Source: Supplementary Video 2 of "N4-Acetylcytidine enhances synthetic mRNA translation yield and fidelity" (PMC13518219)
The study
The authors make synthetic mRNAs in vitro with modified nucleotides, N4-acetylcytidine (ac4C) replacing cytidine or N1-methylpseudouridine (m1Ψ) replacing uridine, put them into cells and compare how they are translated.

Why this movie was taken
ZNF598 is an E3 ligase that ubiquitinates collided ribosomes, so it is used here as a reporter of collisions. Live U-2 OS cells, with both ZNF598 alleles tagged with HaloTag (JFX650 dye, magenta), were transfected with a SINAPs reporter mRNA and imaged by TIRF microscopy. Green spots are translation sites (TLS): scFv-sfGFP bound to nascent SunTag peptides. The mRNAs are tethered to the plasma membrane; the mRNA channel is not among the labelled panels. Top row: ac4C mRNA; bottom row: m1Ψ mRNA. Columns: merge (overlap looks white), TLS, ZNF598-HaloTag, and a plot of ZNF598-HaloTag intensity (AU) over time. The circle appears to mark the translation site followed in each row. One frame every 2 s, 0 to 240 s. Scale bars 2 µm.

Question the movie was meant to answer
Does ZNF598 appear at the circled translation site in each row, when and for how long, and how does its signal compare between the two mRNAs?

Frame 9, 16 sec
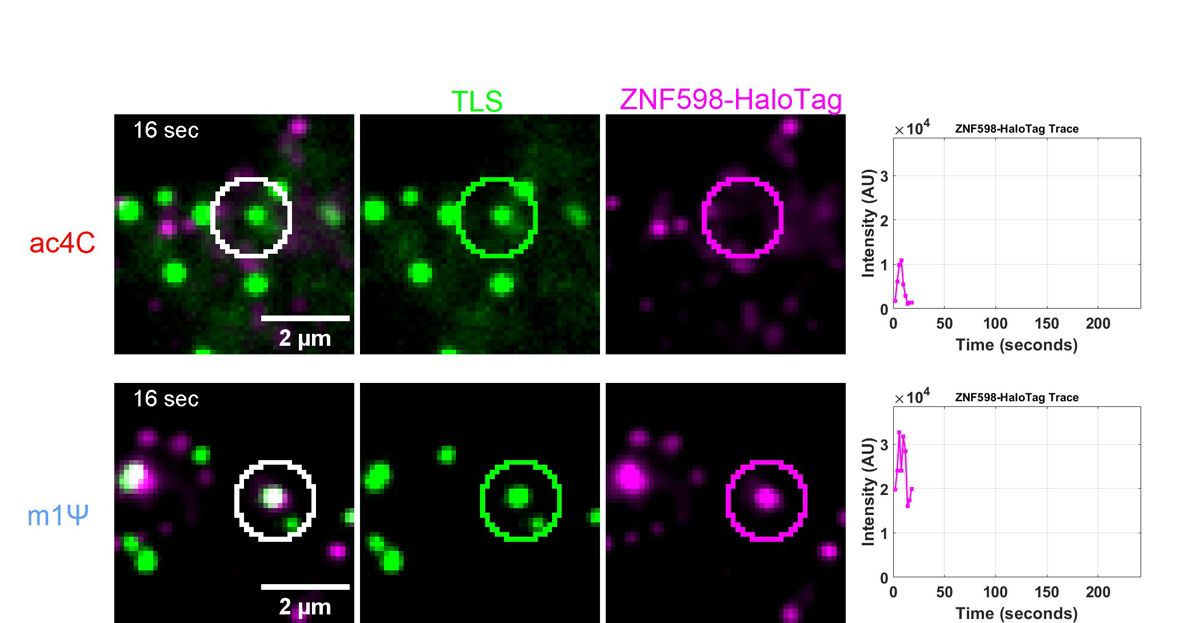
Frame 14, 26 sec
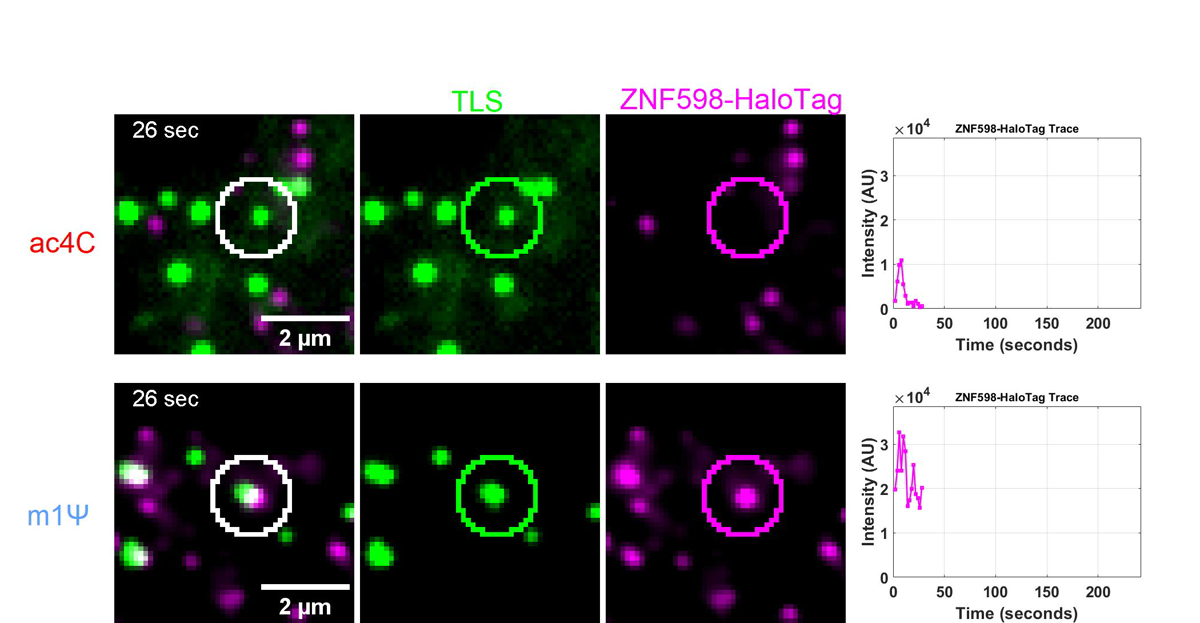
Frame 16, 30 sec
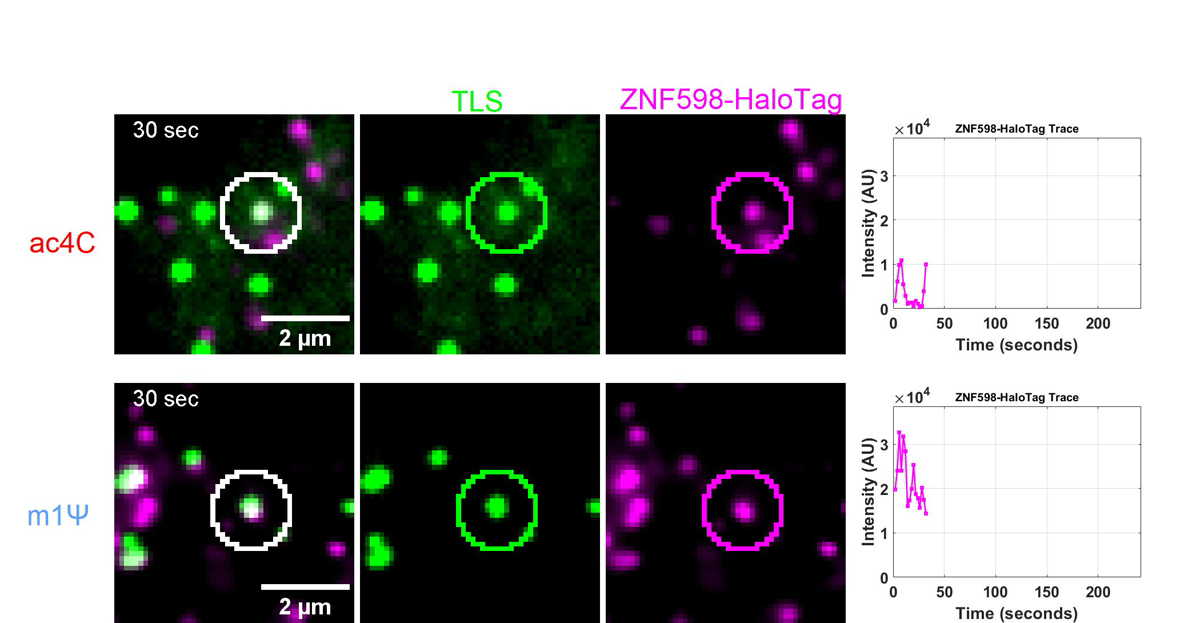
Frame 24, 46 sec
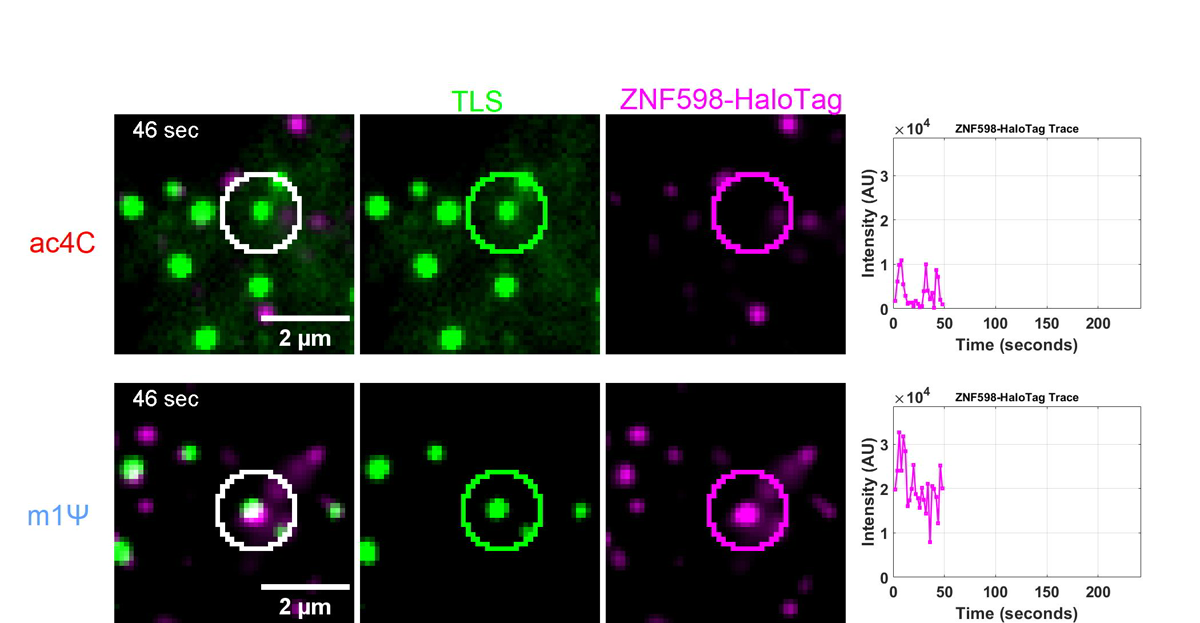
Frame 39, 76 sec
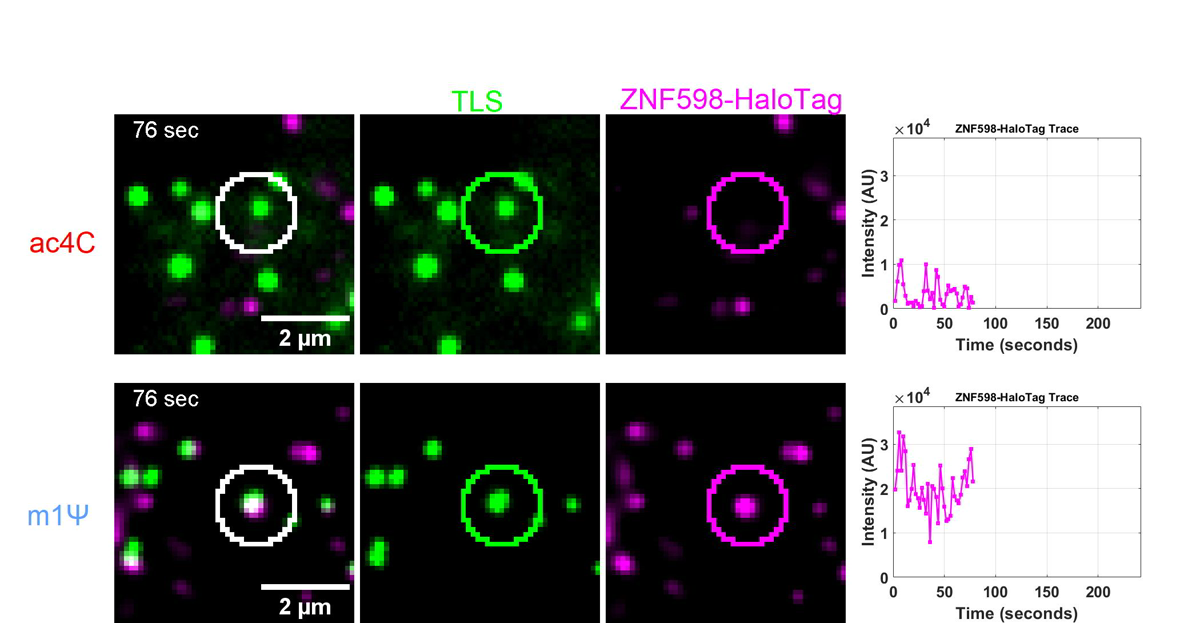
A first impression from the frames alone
Some ZNF598 spots stay put for a minute or more with no visible nascent peptide. Frames: in the sheets, two m1Ψ-field ZNF598 spots recur in nearly the same place for about a minute, and one bright ac4C-field spot does so from about 130 to 208 s, with no SunTag signal on them. Other ZNF598 spots in the same fields move or vanish between frames. The notes put off-site ZNF598 down to endogenous mRNAs, but an untethered mRNA should drift more. Inference: these could be tethered reporters whose ribosomes collided before exposing SunTag or after releasing it, membrane- or ER-bound endogenous polysomes, or a non-ribosomal ZNF598 store. If they are reporters, counting only translation sites would miss the most strongly stalled mRNAs. The mRNA channel is not shown, so the movie cannot decide.

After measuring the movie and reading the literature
Collision-sensor spots that sit still off reporter sites
In two small cell regions, 17 of 30 long-lived spots of the ribosome-collision sensor ZNF598 sat where no reporter translation was visible; most likely they mark other anchored mRNAs, but this movie cannot identify them.

The test that would name these spots, the mRNA channel or untransfected cells, is not available, so their identity stays open. What can be shown is that they exist and persist. ZNF598 binds collided ribosomes; a spot that stays put should mark something held in place. Of 30 ZNF598 tracks with at least 20 points and away from the edges, 17 had no translation site with them, 8 of 10 in the ac4C crop and 9 of 20 in the m1Ψ crop. These are two crops of about 5 µm, and the tracks are not independent.

Of the reader's three spots, two are clean. The upper-left m1Ψ spot lasts from 16 s to the end at 240 s, and the lower-right ac4C spot from 128 to 226 s, in every frame and with no detectable green. The lower-left m1Ψ spot is later overlapped by a translation site. When detections were shuffled, no track exceeded 10 points, against 87 and 119 in the data, so different particles visiting in turn are excluded for the long tracks.

The absence of green has limits. Spots below roughly 40-80 display units would be missed, and the m1Ψ panel is clipped to black. Few nascent chains cannot be ruled out there.

Mobility does not settle the cause. In ac4C it is indistinguishable from that of translation sites (8 v 13 tracks). In m1Ψ, off-site spots move less than ZNF598-positive sites over 2 s (p = 0.002) but not clearly over 20 s (p = 0.13). None was seen to arise from a translation site (15 of 15 testable) or become one (9 of 9).

The method paper weighs against hidden reporters: with the mRNA visible, many ZNF598 spots were off reporters, and non-translating reporters recruited none (PMC12436648). Untethered mRNAs can also be nearly static in U2OS cells (PMC12700784), so stillness does not require the tether. I infer stalled polysomes of other, anchored mRNAs, at about 65%. Tethered reporters without visible SunTag, and a protein or dye store, each keep about 15%.

Off-site spots are thus already reported; only their dwell and mobility may be new. The source paper's text scores ZNF598 at translation sites alone; its Fig. 4 could not be opened, and the supplement page checked holds blots. A practical consequence, not tested here, is that chance overlap with such spots should be estimated when scoring co-localization.

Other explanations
1. Tethered reporter with stalled ribosomes and no visible SunTag (about 15%). For: tethered RNA spots without a TLS are common in Video 1 (crude count 69% of RNA spots for ac4C, 47% for m1Ψ; a different dish); ac4C mobility like TLS; m1Ψ green clipped. Against: no recruitment to non-translating reporters in PMC12436648 (plasmid-made mRNA); SunTag is at the start of the ORF, so a queue should be green; no conversion to or from a TLS (15 of 15, 9 of 9); m1Ψ mobility differs at 2 s. Untested: mRNA channel.
2. Non-ribosomal ZNF598 store, aggregate or dye-loaded vesicle (about 15%). For: still, bright, sudden arrival; nothing here excludes it. Against: brightness overlaps TLS-bound ZNF598 (median LoG 107 v 106 ac4C, 77 v 97 m1Ψ, a check, clipped); one search found no ZNF598 foci. Untested: dye-only cells.
3. Co-transfected non-SunTag IVT mRNA (under 5%). A CD25 balancer is described for fixed-cell work, not for this experiment.
4. Linking artefact or serial visitors: rejected for the long tracks (step sizes).
5. Channel misregistration: rejected; offset 1-4 screen px (about 20-80 nm), corrected, and a 16 px radius moves only 1 of 30 tracks between classes.

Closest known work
PMC12436648 (opened), nearest: same ZNF598-HaloTag U-2 OS approach with tethered SINAPS reporters in TIRF. Same: many ZNF598 spots off reporters, attributed to other mRNAs; binding for minutes, but measured on reporters. Differs: modified IVT mRNA here. Left as new: only the dwell (up to 224 s, cut by the movie's end) and mobility of off-reporter spots, which I did not find there; its movies and appendix were not opened.
PMC12700784 (opened): static endogenous NOTCH2 and MAP1B mRNAs in U2OS; no ZNF598.
PMC6224477 (abstract only): ZNF598 engages collided di-ribosomes.

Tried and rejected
Linking artefact; serial visitors; channel offset; field drift; repeated frames; panel-edge effects (removed 2 of 19 tracks). Conversion between ZNF598-only and TLS: none seen. Faint green: not measurable in ac4C, not decidable in m1Ψ because of clipping. The claim that mobility is TLS-like was withdrawn for m1Ψ. Other movies as controls: no ZNF598 channel. ZNF598 copy number was not estimated because the display is clipped.

